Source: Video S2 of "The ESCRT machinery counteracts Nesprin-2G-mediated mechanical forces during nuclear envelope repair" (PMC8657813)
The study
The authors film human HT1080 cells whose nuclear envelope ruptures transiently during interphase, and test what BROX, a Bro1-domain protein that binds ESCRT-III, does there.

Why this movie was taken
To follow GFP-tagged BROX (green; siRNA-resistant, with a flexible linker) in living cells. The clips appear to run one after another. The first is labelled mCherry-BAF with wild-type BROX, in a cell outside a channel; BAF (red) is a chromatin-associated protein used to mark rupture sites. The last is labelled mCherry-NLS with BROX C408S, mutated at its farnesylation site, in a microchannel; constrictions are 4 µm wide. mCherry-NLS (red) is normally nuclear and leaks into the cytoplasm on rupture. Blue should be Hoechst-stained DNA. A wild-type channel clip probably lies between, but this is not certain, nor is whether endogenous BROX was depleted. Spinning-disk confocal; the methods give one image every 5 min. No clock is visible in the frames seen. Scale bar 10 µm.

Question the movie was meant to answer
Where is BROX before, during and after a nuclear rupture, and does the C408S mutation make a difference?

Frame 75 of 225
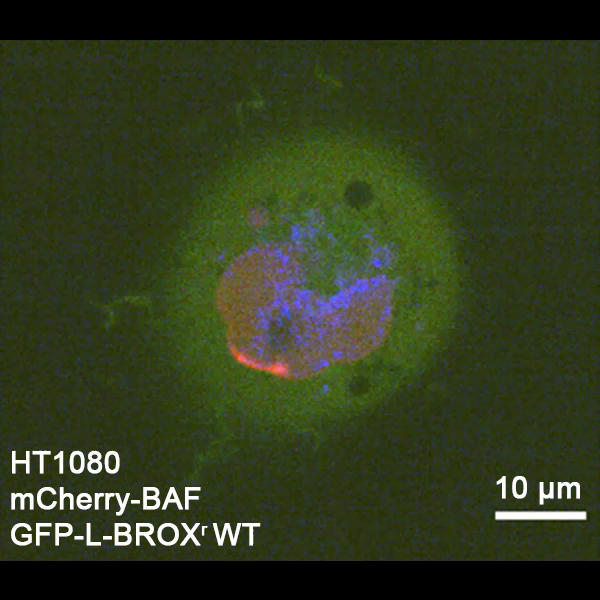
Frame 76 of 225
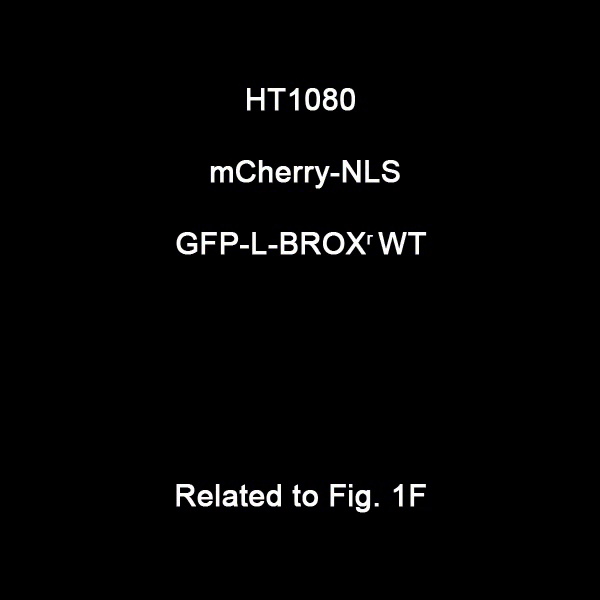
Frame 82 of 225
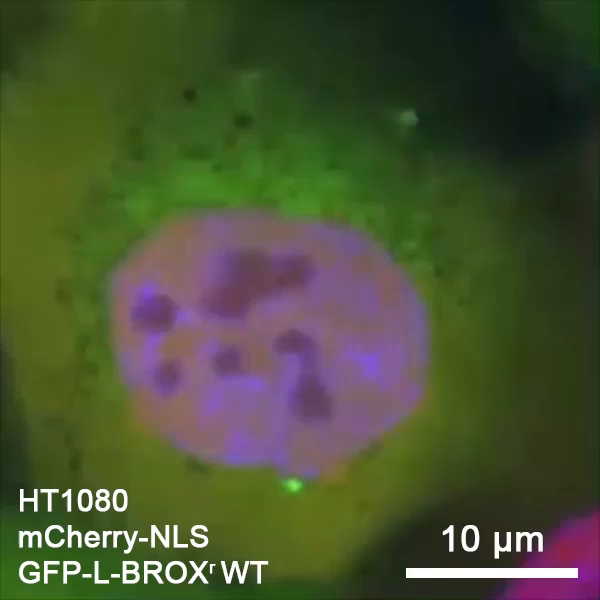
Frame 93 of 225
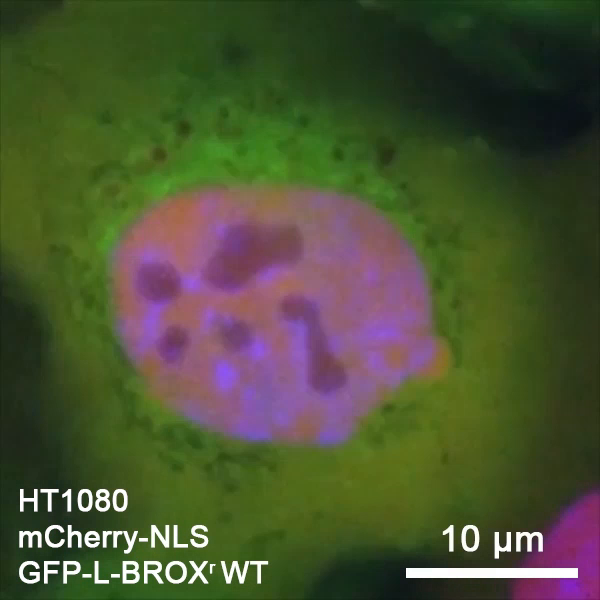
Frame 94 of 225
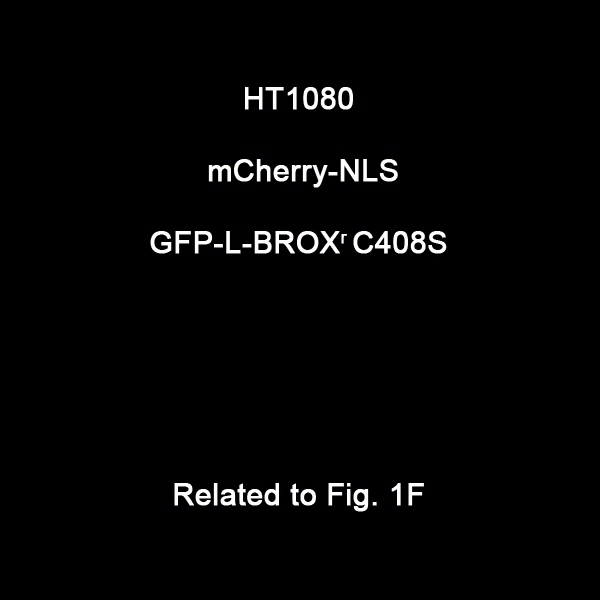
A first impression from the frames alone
Two weak spots on one nucleus swell and burst in turn, each drawing its own BROX visit. Seen: a BROX focus beside a bulge at 82; at 87 an NLS-filled bleb near that first site and a Hoechst-positive hernia at the other; at 93 the first-site bleb is gone and a bleb stands at the hernia site. The notes, from the full frames, record about 30 min between leaks and refilling between them. Inference: the nucleus may act as a pressurised vessel with two patched holes, where import reloads pressure and the weaker patch fails next. Each BROX visit may seal membrane without restoring lamina strength. Repeat rupture is known elsewhere; alternation between two patches with separate BROX visits in one nucleus is less familiar.

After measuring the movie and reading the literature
One nucleus bursts twice at separate rim spots
In one filmed human cell the nucleus leaked at one spot on its rim, refilled, then leaked about half an hour later at another spot about 7 micrometres away, and the repair-linked protein BROX briefly gathered at each spot; whether the two spots take turns cannot be told from one cell.

What cannot be tested comes first. Alternation beyond chance needs many nuclei; import as the source of pressure needs an import block; a weak lamina after BROX leaves needs a lamin marker. This movie offers one nucleus with two filmed leaks.

What is seen is clear. The cell is flat and outside any channel, with wild-type GFP-BROX and mCherry-NLS. Aligned by its nucleoli, its nucleus has two active places on the rim, 6.8 um apart. At frame 83 the lateral place is a bleb holding NLS and DNA. One frame later the NLS has leaked (nucleus/cytoplasm ratio 1.99 to 1.16) and BROX forms a ring of puncta on that bleb. BROX is gone by the next frame. Over five frames the nucleus refills to 2.17 while a DNA-poor bleb at the bottom lengthens from 0.7 to 3.7 um. At frame 90 it bursts (ratio 1.03), BROX sits there for two frames, and the bleb flattens. In the last two frames the lateral hernia is longer again. The leaks are six frames, 30 min, apart by the labels on Fig. 1F, which prints this same cell. BROX marked the burst site in 2 of 2 filmed leaks.

Several measurements limit the first reader's story. The BROX focus at frame 82 lies 2.5 um from the later bottom bleb and no leak is filmed before it; it may be an earlier burst there, a third site or a vesicle, since another green speck lies in the cytoplasm. The lateral site does not burst again before the clip ends. Both protrusions lengthen together during refilling, so they do not simply trade off. Even granting the unseen first burst, two independent equal sites would alternate over three events one time in four. None of three other movies showed a second example, though few clips could.

The plainest reading is two rupture-prone places under a common load, each visited by BROX when it has just opened. The load may be internal pressure, outside squeezing or both.

The paper prints the first leak and, unlabelled, the growing second bleb; the second leak is only in the movie. One BROX-depleted trace dips twice without location. The nearest paper I opened, PMC8928808, already weighs several ruptures per nucleus against a pressurised-vesicle picture and finds them consistent with independent events; repeated rupture at blebs is also known. What is left as new is one live example of BROX visiting two places on one nucleus.

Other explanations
1. Independent bursts at two high-curvature sites, no memory: compatible, about 50% within the leading explanation. For: PMC8928808 found multi-site rupture consistent with independent probabilities. Against: nothing here.
2. Pressure-coupled alternation, or a freshly repaired site being briefly stronger: compatible, about 15%. For: S grows after E bursts, E grows after S bursts. Against: chance 1 in 4 to 1 in 2; both sites grow together at 85-89.
3. Outside actomyosin squeezing rather than import as the load: compatible, untested here. For: blebbistatin lowers rupture frequency in HT-1080 cells (PMC4962089).
4. One rotating site: under 2%. Against: nucleoli-registered sites 6.8 um apart, both visible at 87-89.
5. Focus drift, display scaling or splice: under 3%. Against: nuclear red falls while cytoplasmic red rises (83-84: 149 to 103 with 75 to 89; 89-90: 159 to 101 with 73 to 98), with local BROX.
6. Frame 82 focus is a third site or a vesicle: about 30-40%. For: 2.5 um offset; another green speck exists in the cytoplasm. Against: it touches the rim while NLS is still refilling.
7. Reversine pre-treatment made nuclei fragile (Methods): may contribute; not certain that it applied to this clip.

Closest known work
Nearest, PMC8928808 (opened, passages): several rupture sites in one nucleus, compared with pressurised giant vesicles in which each rupture resolves before the next; counts fit independent probabilities, and hypo-osmotic swelling lowered rupture. Same: the two-hole pressurised-vessel idea. Differs: sites largely counted in fixed cells, no BROX timing in the passages read.
PMC13761373 (opened, passages): NLS-GFP time-lapse; blebs form first, rupture repeatedly at the same bleb, and some nuclei carry second blebs. Differs: mouse fibroblasts, no BROX.
PMC4962089 (opened, passages): repetitive ruptures by mCherry-NLS, HT-1080 wild type included. Differs: no site order in passages read.
PMC12669966 (abstract only): lamin B1 loss marks ruptured blebs.
PMC5057282 and PMC4833568: tried, not available.
Left as new: one live example in which BROX visits two places on one nucleus in successive leaks.

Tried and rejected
Intensity registration failed at 84 and 91 (correlation 0.23, 0.31), replaced by nucleoli landmarks. The first cytoplasm region was entered by the S bleb at 88-89 and gave false N/C of 1.18 and 1.09; moved. The first automatic bleb areas were unusable in several frames; chord-based areas include nuclear body, so reach is used for trend only. Rejected: one rotating site; focus or display artefact; a filmed third burst; proof of alternation.

